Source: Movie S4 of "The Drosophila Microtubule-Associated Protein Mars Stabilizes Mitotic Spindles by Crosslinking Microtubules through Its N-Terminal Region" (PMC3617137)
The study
The authors ask what Mars does at the mitotic spindle and which part of the protein does it. They split Mars into an N-terminal half (aa 1–430) and a C-terminal half (aa 431–921), test the pieces with purified tubulin, and overexpress GFP-tagged versions in early fly embryos, using fixed staining and live imaging.

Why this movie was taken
It is part of the description of embryos overexpressing the C-terminal half. A living Drosophila embryo at the syncytial blastoderm stage (many nuclei sharing one cytoplasm) carries a GFP-C-Mars transgene. Green is GFP-C-Mars, the only channel; DNA, tubulin and membranes are not labelled. The paper treats the rounded green bodies as interphase nuclei. Single panel, 81 frames. No clock or scale bar is printed in the frames shown, and the frame interval, field size and whether each frame is a single plane or a projection are not stated.

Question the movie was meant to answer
How do the nuclei of an embryo overexpressing GFP-C-Mars look and behave over time?

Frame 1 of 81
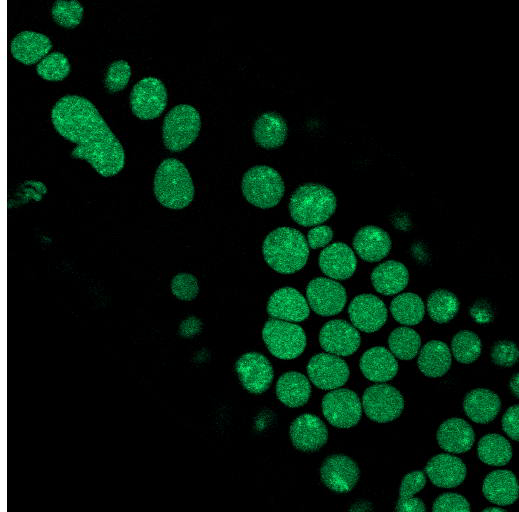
A syncytial fly embryo is a shared cytoplasm in which nuclei normally divide in near-synchronous waves just under the surface. From other work, centrosomes, microtubules and cortical actin keep neighbouring spindles apart, so each interphase begins with evenly spaced nuclei of similar size. Mars, a relative of vertebrate HURP, binds spindle microtubules and helps spindles assemble. Here the embryo carries extra C-terminal half, and the movie asks how its nuclei fare.

The nuclei are in an interphase-like state: GFP-C-Mars fills smooth, sharply bounded bodies and is nearly absent from the cytoplasm, so the fragment is being imported or retained behind an apparently intact envelope. No spindle-shaped signal is visible. Some nuclei hold brighter patches, perhaps fragment bound to chromatin, though DNA is unlabelled.

The array is already disordered. Nuclei crowd together in one region and leave wide nucleus-free stretches elsewhere; they differ in size, and some press flat against each other. One giant, elongated, lobed body probably arose from nuclei that fused or failed to separate in an earlier division. Small nuclei could carry too little DNA, but faint or small profiles may simply lie partly outside the focal plane on the curved surface. A single frame cannot show how this disorder arose.

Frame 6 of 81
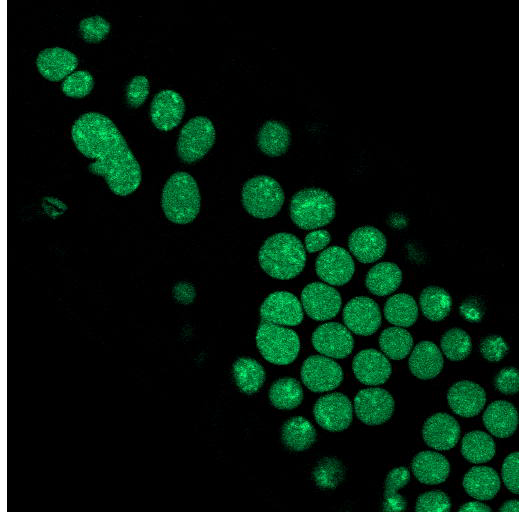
The shared cytoplasm is carrying the nuclei inward from both ends of the field. The scattered group with the giant nucleus moves steadily toward the main cluster, while nuclei at the opposite end move the other way, so the gaps between them narrow. Whole-embryo drift would shift them all together; opposed movement instead suggests cytoplasmic flow or cortical contraction, which GFP-C-Mars cannot tell apart. Several nuclei at the cluster's edges fade, most likely because they are sinking out of the focal plane rather than losing the protein.

The nuclei remain interphase-like, keeping GFP-C-Mars inside sharp boundaries. In the scattered group the signal becomes grainier, with bright spots, and some profiles shrink slightly. That could be the fragment following chromatin as it begins to condense before mitosis, though a changed optical section could look similar. The giant nucleus stays in one piece. The tightly pressed cluster pair keeps a dark line along most of its contact, but at one outer corner GFP-C-Mars partly bridges it, rising from about half to three quarters of the nuclear level. That is brighter than where other neighbours touch, so the two may already be joined at a level the section only grazes.

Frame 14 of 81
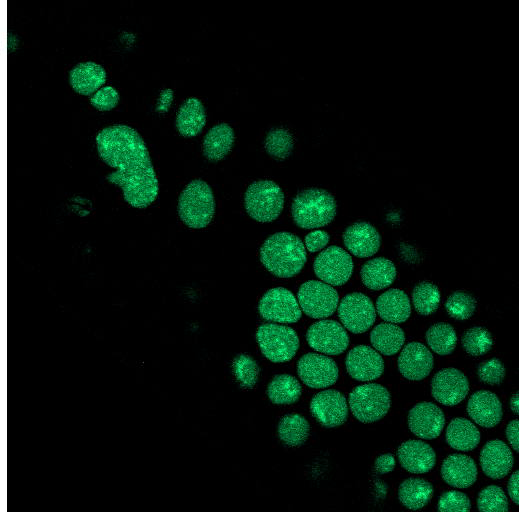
The shared cytoplasm is still converging, and displacement grows with distance: the farthest scattered nuclei move most, the middle of the main cluster hardly moves, and nuclei at the opposite end drift back toward it. That pattern fits the cytoplasm or cortex contracting as a continuous sheet better than nuclei migrating individually, though neither is labelled.

Nuclei in the scattered group probably shift out of the focal plane too, since one small profile shrinks to a sliver while some at the far edge of the cluster fill out. Bright patches often appear in these partial sections. They may mark chromatin concentrated near one nuclear face, as in other fly embryos, which weakens the earlier suggestion of condensation.

GFP-C-Mars remains confined, so envelopes appear intact and mitosis has not visibly begun. The flattened pair's corner bridge persists for a few frames and then gives way to a clear gap as the lower nucleus's profile shrinks, so the link has probably left the section rather than broken. At the opposite end of the array, a bent body that was continuous earlier likewise appears as two profiles, most simply because the section has moved off its connecting part. The giant nucleus stays whole.

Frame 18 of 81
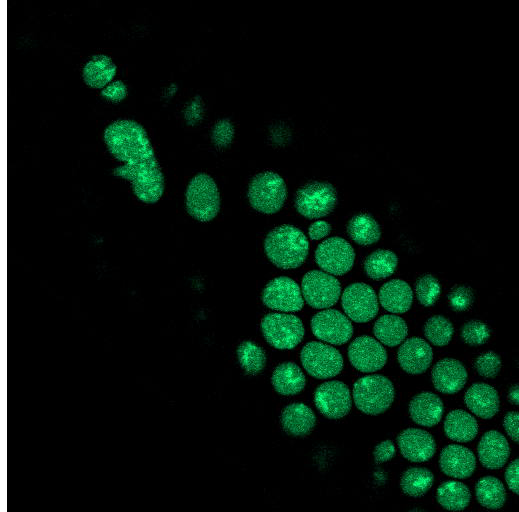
The nuclei are still in an interphase-like state, and the sheet they sit in now mainly moves as a unit. Nearly all of them shift sideways together, with weaker convergence along the array: the main cluster and the opposite end both move toward the scattered group, the opposite end a little faster, while the farthest scattered nuclei still edge the other way. That adds a shared drift or roll, of cytoplasm or of the whole embryo, to the earlier contraction-like movement.

Nuclei along the leading flank shrink and fade in sequence, outermost first, while one on the trailing flank fills out slightly. This graded pattern fits a curved surface rolling through the focal plane better than loss of GFP-C-Mars. Bright patches sharpen in several shrinking flank nuclei, whereas central nuclei stay smooth, supporting chromatin gathered near one face. In other fly embryos pericentric heterochromatin lies apically (PMC11217351), so these sections may graze that pole.

The giant nucleus narrows at its waist but stays continuous; sectioning could explain this, so it is not evidence of division.

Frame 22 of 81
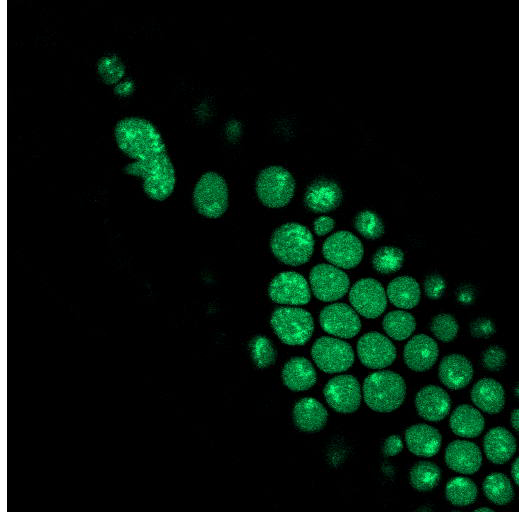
The nuclei remain in an interphase-like state, keeping GFP-C-Mars inside smooth boundaries with no spindle-like signal, while the shared layer continues its sideways drift. The trailing flank and scattered group move roughly one and a half times as far as the leading flank and the opposite end. A rigid roll alone would not easily explain this, so some cytoplasmic or cortical contraction probably persists.

Along the leading flank, outer nuclei keep shrinking and dimming, and a patch becomes clearer in one or two nuclei just inside them, consistent with the optical section moving through the layer. Elsewhere, a compact spot stays in the same part of its nucleus throughout, suggesting a stable nuclear compartment, possibly chromatin-associated, rather than noise. Yet a few fading nuclei stay diffuse, so the apical-chromatin explanation does not fit every nucleus.

The outermost scattered pair also shrinks, probably leaving focus. The giant nucleus remains continuous, and the closely pressed neighbours show a clear gap.

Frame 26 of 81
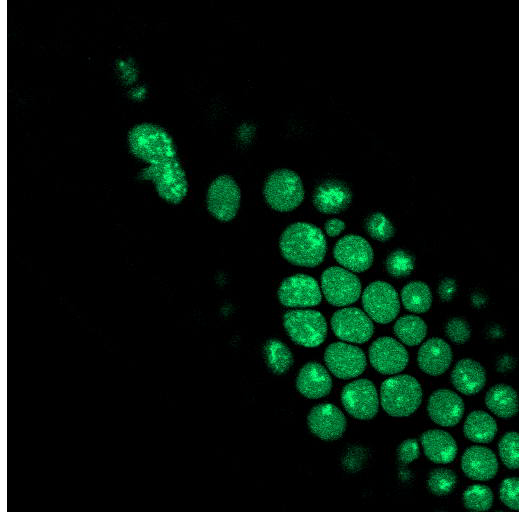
The nuclei stay interphase-like, but the layer carrying them now moves mostly as a unit. The end of the array that lagged before now travels at least as far as the scattered group, while the near edge of the main cluster moves least. Convergence therefore persists on the scattered side but has reversed to slight spreading toward the opposite end, so the simple picture of one contracting sheet no longer fits. Cytoplasmic flow plus a shared drift or roll is more likely.

Nuclei on the leading flank keep dimming and shrinking, while several on the trailing flank enlarge or emerge faintly, as expected if the curved layer is passing through the focal plane. In one shrinking flank nucleus, the GFP-C-Mars patch sharpens, and patches elsewhere keep their places, so these nuclei show no obvious rotation. This again suggests a stable, perhaps chromatin-associated, compartment.

The giant nucleus has a narrower waist but remains joined; its outer neighbours fade too, so sectioning is the likelier explanation than division.

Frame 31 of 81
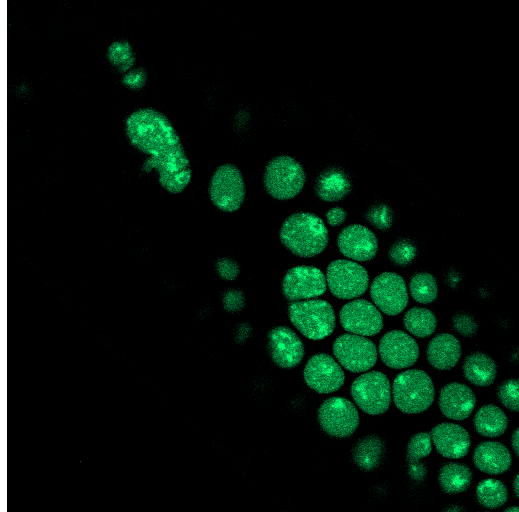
The nuclei stay interphase-like, with GFP-C-Mars held inside smooth boundaries, but the layer carrying them now stretches. The scattered group, which had been approaching the cluster, moves away from it, while nuclei at the opposite end move in a different direction. The earlier convergence has therefore reversed, which suggests cytoplasm or cortex that contracts and then relaxes, or a back-and-forth flow, on top of a shared drift or roll.

The focal plane keeps crossing the layer: nuclei emerge on the trailing flank as outer ones on the leading flank fade. The outermost scattered pair fills out again, so its earlier shrinkage was not loss of protein. The giant nucleus's waist thickens too, which supports sectioning over division, and two small profiles near the opposite end now look joined into one bent body. The flattened pair in the main cluster presses closer without merging.

Most GFP-C-Mars patches keep their places, but one inner leading-flank nucleus loses its spot, probably because the spot has left the section.

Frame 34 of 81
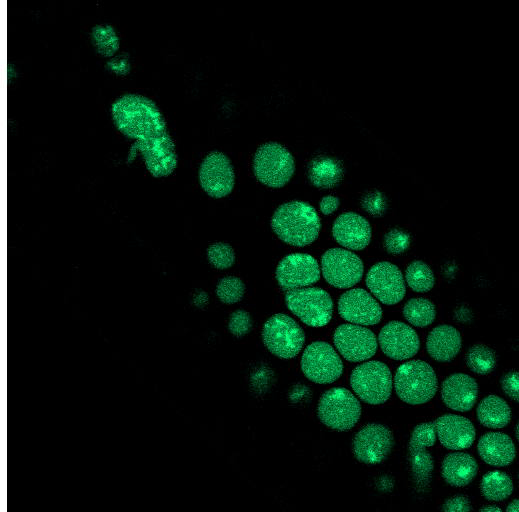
The nuclei remain interphase-like while the layer carrying them goes on stretching. Every nucleus now shifts toward the scattered end, but the scattered group moves farthest, the main cluster about half as far and the opposite end least, with displacement changing gradually between them. Neighbours separate by small, similar amounts, so the shared cytoplasm or cortex is probably relaxing or flowing, rather than nuclei moving individually.

More nuclei come into section along the trailing flank: faint ones appear, and those already there enlarge and brighten, while the faintest at the leading edge fade further. One growing flank nucleus shows branched GFP-C-Mars strands, possibly fragment lying along chromatin; nothing resembles a spindle. In a large cluster nucleus, a bright patch with a dark centre keeps its place, another sign of stable internal organisation.

The giant nucleus stays joined, but its side projection resolves into a thin hook. The bent body's lower lobe lengthens and its upper lobe meets its large neighbour. Both probably reflect irregular shapes being cut at new levels. The flattened pair still keeps a dark boundary along most of its contact, but GFP-C-Mars again partly bridges the outer corner where it did before, so this is probably the same link returning to the section.

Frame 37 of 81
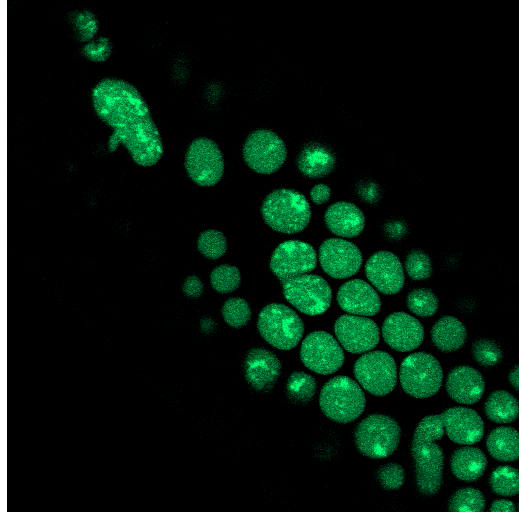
The layer of nuclei is still being stretched. The scattered group moves away from the cluster fastest, the main cluster follows more slowly, and the opposite end hardly shifts along the array. The cluster and opposite end also drift sideways toward the leading flank, but the scattered group does not, so the layer is shearing as well as lengthening. Such a smooth gradient fits relaxing cortex or flowing cytoplasm. Nuclei keep filling out on the trailing flank, one revealing branched GFP-C-Mars strands, as outer leading-flank nuclei fade. Two faint nuclei also emerge on the leading side near the giant, so a uniform roll cannot be the whole explanation.

This deeper section exposes connections between nuclei. The bent body is now clearly continuous with its large neighbour through an arched bridge, probably an incomplete separation or fusion already present out of plane. The flattened pair shows stronger signal across its outer corner, the place that was bridged near the start, which favours a standing link coming back into section over new contact. The giant's waist thickens again. Nothing indicates mitosis; GFP-C-Mars stays nuclear.

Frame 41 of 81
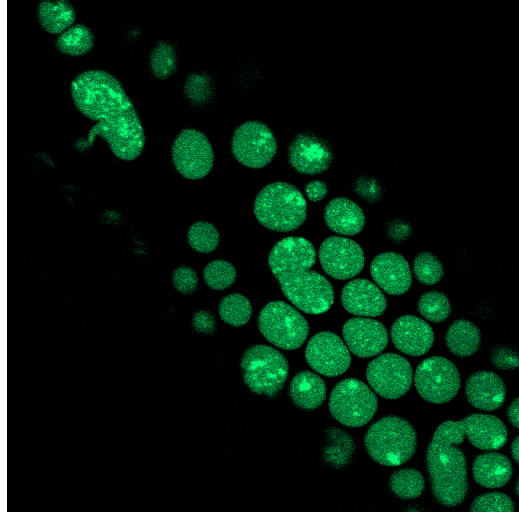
The shared cytoplasm is still spreading, now around a nearly stationary centre: the scattered group and the opposite end move apart while the middle of the main cluster stays put. Sideways motion has almost stopped in the middle, but the two ends now swing to opposite flanks, the opposite end toward the leading one. A shared roll would not turn the ends in opposite senses, so relaxing or flowing cytoplasm is favoured.

Most nuclei widen by about 6%, and nuclei fill out both on the trailing flank and near the giant. A deeper section through a curved layer probably explains this, although interphase swelling by protein import could contribute.

The flattened pair now shares continuous GFP-C-Mars across a broad neck, its boundary lost progressively from the corner that was already bridged. Real merging could do this, but because the same corner link was visible early and vanished while nuclear profiles were smallest, a pre-existing connection entering focus is the likelier reading. The arched bridge persists, and the giant's hook now reaches as a thin thread toward a faint body, resembling a remnant of failed separation. GFP-C-Mars stays nuclear, with no spindle, so these links appear within interphase.

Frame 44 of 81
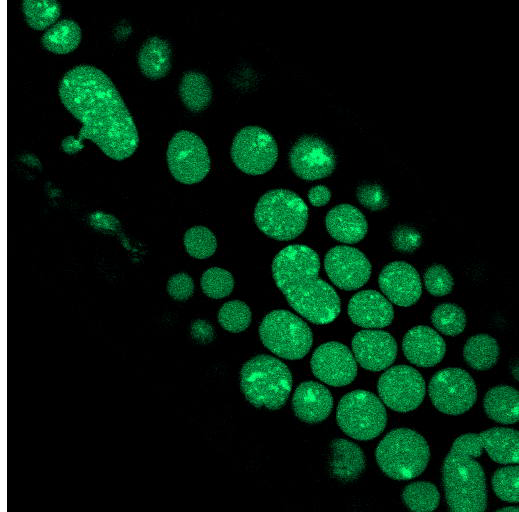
The nuclei remain interphase-like, and the layer holding them now spreads in both directions, not only lengthwise. Spacing within the cluster and across the array grows by a few percent, and many nuclei widen by a similar fraction. Swelling by protein import alone would not separate neighbours this way, so the layer is probably relaxing or flattening, though a deeper section could contribute to nuclear size.

The giant's waist has almost disappeared, while its thread shortens and thickens toward a small body that now fills with GFP-C-Mars. This strengthens the case for a small nucleus tethered to the giant, perhaps after failed separation. Nearby, irregular bodies with a grainy tail brighten into section, possibly nuclear fragments.

The formerly flattened pair keeps its broad neck and the arched bridge persists, so both look like lasting connections rather than momentary overlap. Many bright patches keep their places, and no spindle forms.

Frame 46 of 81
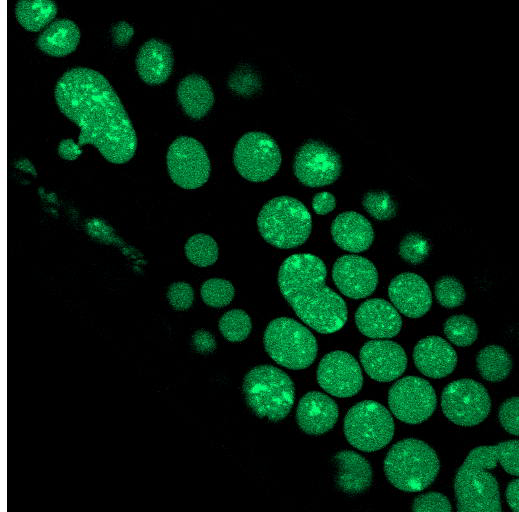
The layer of nuclei keeps spreading in both directions, but its still point has moved toward the scattered end. The main cluster now travels fastest, away from the scattered group, while the giant barely moves along the array and only the outermost pair still edges outward. Almost every nucleus also shifts slightly toward the flank with the irregular bodies. Displacement still grades smoothly, so shared cytoplasm or cortex is probably stretching or flowing with an added drift. Nuclei widen only slightly.

Nuclei brighten on both flanks, including two faint ones beside the scattered group, so flattening or a deeper section explains this better than rolling. Beyond the giant, the irregular bodies and grainy tails brighten into a broken chain, perhaps fragments of damaged nuclei or a badly separated one.

One nucleus between the giant and the cluster loses its GFP-C-Mars streak within two frames while other patches persist, so the streak probably left the section. The joined pair keeps its broad neck and the arched bridge persists. The giant's small companion stays beside its projection, but their link looks no stronger. GFP-C-Mars stays nuclear, with no spindle visible.

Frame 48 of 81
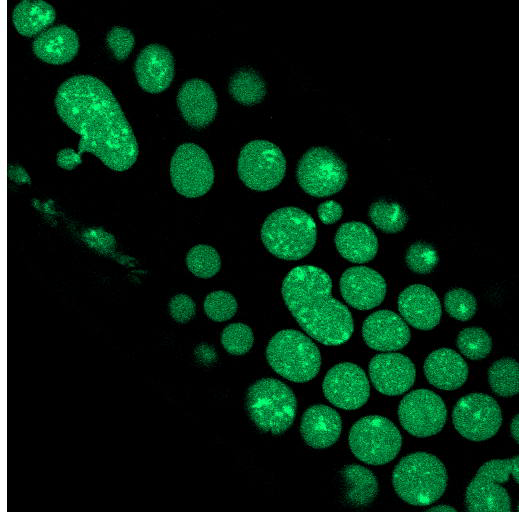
The layer is still spreading in both directions, now with a stronger shared drift that carries nearly every nucleus toward the main cluster's end. The giant, which had been almost still along the array, has joined this movement; the outermost pair barely has, and nuclei at the far end travel about twice as far as the giant. Spacing therefore grows by a few percent both along and across the array, again fitting stretching cortex or flowing cytoplasm. The chain of irregular bodies moves with nearby nuclei, so it probably lies in the same cytoplasm.

On the trailing flank, faint nuclei enlarge and brighten and one gains a compact GFP-C-Mars spot, while the faintest nucleus on the opposite side dims slightly. Most likely the focal plane is still crossing the layer. One flank nucleus now shows a bar-like streak, but it lies inside a rounded nucleus with retained signal, so it is not evidence of a spindle.

The joined pair, arched bridge and giant's companion persist, and the nuclei remain interphase-like.

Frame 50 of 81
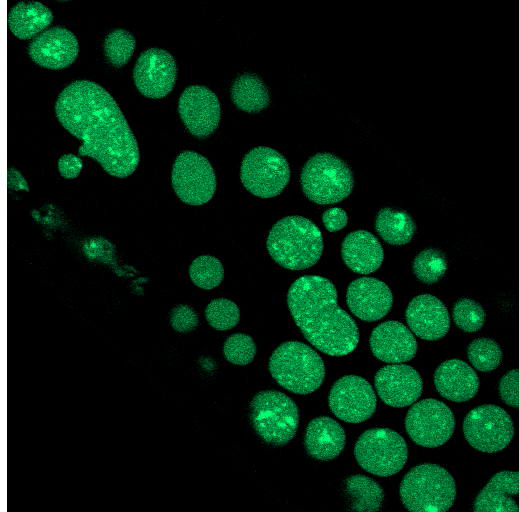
The layer of nuclei keeps stretching on top of the shared drift: the main cluster's far end still travels fastest, while the outermost scattered pair stays almost still along the array and shifts only sideways. Movement again grades smoothly between them, so relaxing cortex or flowing cytoplasm remains the likeliest carrier.

The giant's tether has receded. Its projection, which had reached the small companion, shortens to a stub and leaves a clear dark gap, while the companion stays rounded and filled with GFP-C-Mars. The link may have retracted, or simply left the section, so the earlier case for a tethered nucleus is weaker. The joined pair, by contrast, keeps its broad neck and notch.

Trailing-flank nuclei enlarge slightly, and one bar-like streak thickens into a patch, supporting an internal compartment cut at a new level rather than a spindle. The faintest leading-flank nucleus nearly vanishes as its neighbours persist, as expected from loss of focus. All other nuclei remain interphase-like.

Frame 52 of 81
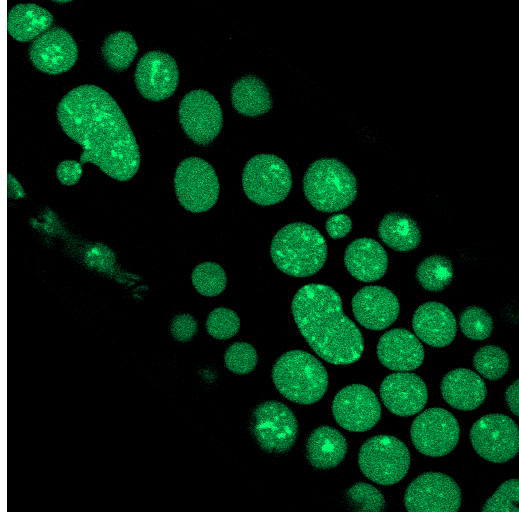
The layer is still stretching along and slightly across its length. Nearly every nucleus shifts toward the main cluster's end, but the cluster's far nuclei travel three to four times as far as the outermost scattered pair, which only begins to follow. Flowing or relaxing cytoplasm remains the likeliest carrier.

The giant's projection again tapers out toward its small companion and almost reaches it. The previous note's retraction therefore looks more like a thin link slipping out of section, and a tether from failed separation regains some support. Beyond the giant, a faint haze of GFP-C-Mars now joins the irregular bodies that looked like a broken chain. They are perhaps parts of one stretched or damaged nucleus, though out-of-focus signal could bridge them.

The joined pair's notch becomes shallower, as either rounding of a merged nucleus or a new section level would produce. Other nuclei stay sharply bounded and interphase-like, with no spindle.

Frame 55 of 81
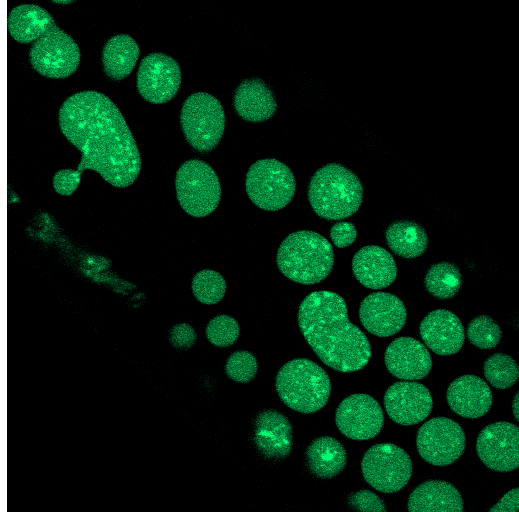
The layer is still stretching, now across as well as along its length. The cluster's far end outpaces the almost stationary scattered pair, and the two flanks drift apart sideways. Flowing or relaxing cytoplasm still fits best.

The giant nucleus now has a continuous GFP-C-Mars bridge to its small companion. The companion moves slightly away as the bridge narrows at its end, which is what a real tether would do and makes failed separation more likely than chance contact. The outermost scattered pair, previously divided by a thin boundary, now shows signal across part of its contact; this could be joining, or overlap in a new section. In the cluster's joined pair the notch sharpens again, so its earlier shallowing was not steady rounding-up.

A small trailing-side nucleus enlarges and gains spots while leading-flank nuclei shrink or fade, so the section is still shifting. One nucleus's bright patch resolves into a ring around a dark core, perhaps chromatin around a nucleolus-like space. No spindle forms.

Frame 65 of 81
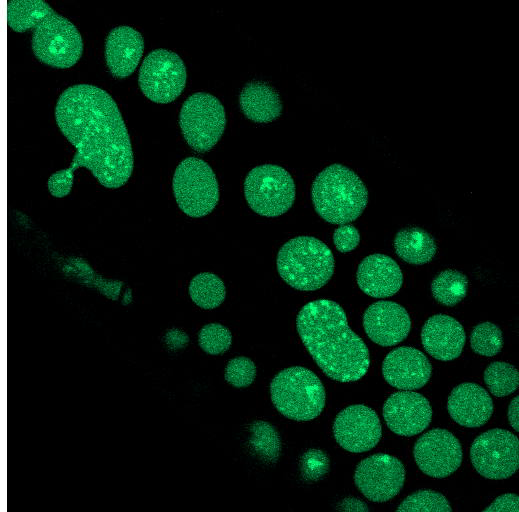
The outermost scattered pair has become one continuous body. The partial contact at one edge of their flattened boundary spreads across it within a few frames, until GFP-C-Mars in the neck matches the nuclear interior and the dark line is gone. Both nuclei nearly keep their size while this happens, so genuine joining fits better here than a new section, although a link from below cannot be excluded without an envelope marker.

The layer is still being stretched, around a still point among the scattered nuclei: the outermost pair and the main cluster's far end move apart, and the two flanks edge away from each other. Most central nuclei keep their size as their spacing grows, so flowing or relaxing cytoplasm explains this better than nuclear swelling.

The giant and its companion shift together, and the thread between them persists while the companion becomes pear-shaped toward it, making a physical tether, probably from failed separation, more convincing. The cluster's joined pair stays continuous. Nuclei on the chain's flank dim and one loses its bar-like streak, probably leaving focus. Elsewhere, bright patches sharpen, some around dark cores. Nuclei remain interphase-like without spindles, but the unknown frame interval prevents calling this arrest.

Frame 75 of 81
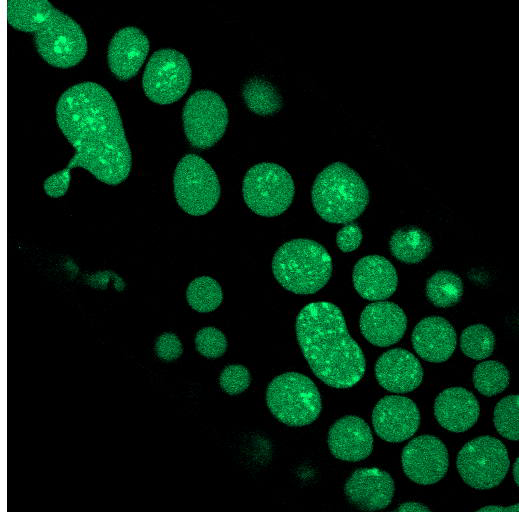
The nuclei remain interphase-like while the layer carrying them changes from stretching to shearing. The main cluster's far end swings sideways toward the flank with the irregular chain, as nuclei near the giant barely move and the scattered end edges slightly inward. Lengthwise spreading has therefore stopped or mildly reversed, as expected if cytoplasm or cortex flows back and forth.

Contacts between nuclei come and go. The tiny nucleus between two large ones is bridged to one of them by a short neck, clearest between frames 68 and 74 and weaker again by 75. Two scattered nuclei near the giant are joined only by a faint signal around frame 71, which then fades. Grazed links or brief contact would look alike, so a single bridged frame is not proof of fusion. The outermost pair and the cluster's joined pair, by contrast, stay continuous, and the giant's companion stretches along its persistent thread.

Two nuclei on the chain's flank nearly vanish, and in one the compact GFP-C-Mars patch outlasts the surrounding nucleus, supporting a patch near one face, perhaps apical chromatin. The chain breaks into dim pieces as faint nuclei emerge on the opposite flank. Speckling shows no general rise, and nothing indicates mitotic entry.

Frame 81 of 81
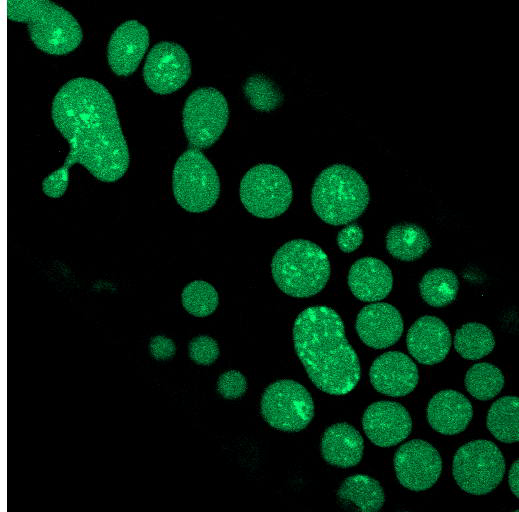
The nuclei are still interphase-like, but two scattered nuclei between the giant and the main cluster now share GFP-C-Mars. The faint contact seen earlier, lost by frame 75, returns and becomes a continuous neck, with both nuclei tapering into it. They draw slightly closer while the array around them resumes spreading, so this could be genuine joining. A pre-existing link from failed separation entering the focal plane would look much the same, and without an envelope marker the two cannot be told apart. The tiny nucleus, meanwhile, shows only a weak contact with its large neighbour, so not every bridge lasts.

The cluster continues sideways toward the chain's flank as the scattered end moves outward again, consistent with back-and-forth flow. Nuclei on that flank shrink or vanish; in one, the patch sharpens as its outline shrinks, again suggesting chromatin near one face.

The giant's tether and the cluster's joined pair persist. In a companion movie of the same fragment, nuclei entering mitosis lose most of their signal and then show spindle shapes; neither happens here. The movie ends without visible mitosis: disordered, unequal, partly connected nuclei that retain the fragment. With the elapsed time unknown, this does not prove arrest.

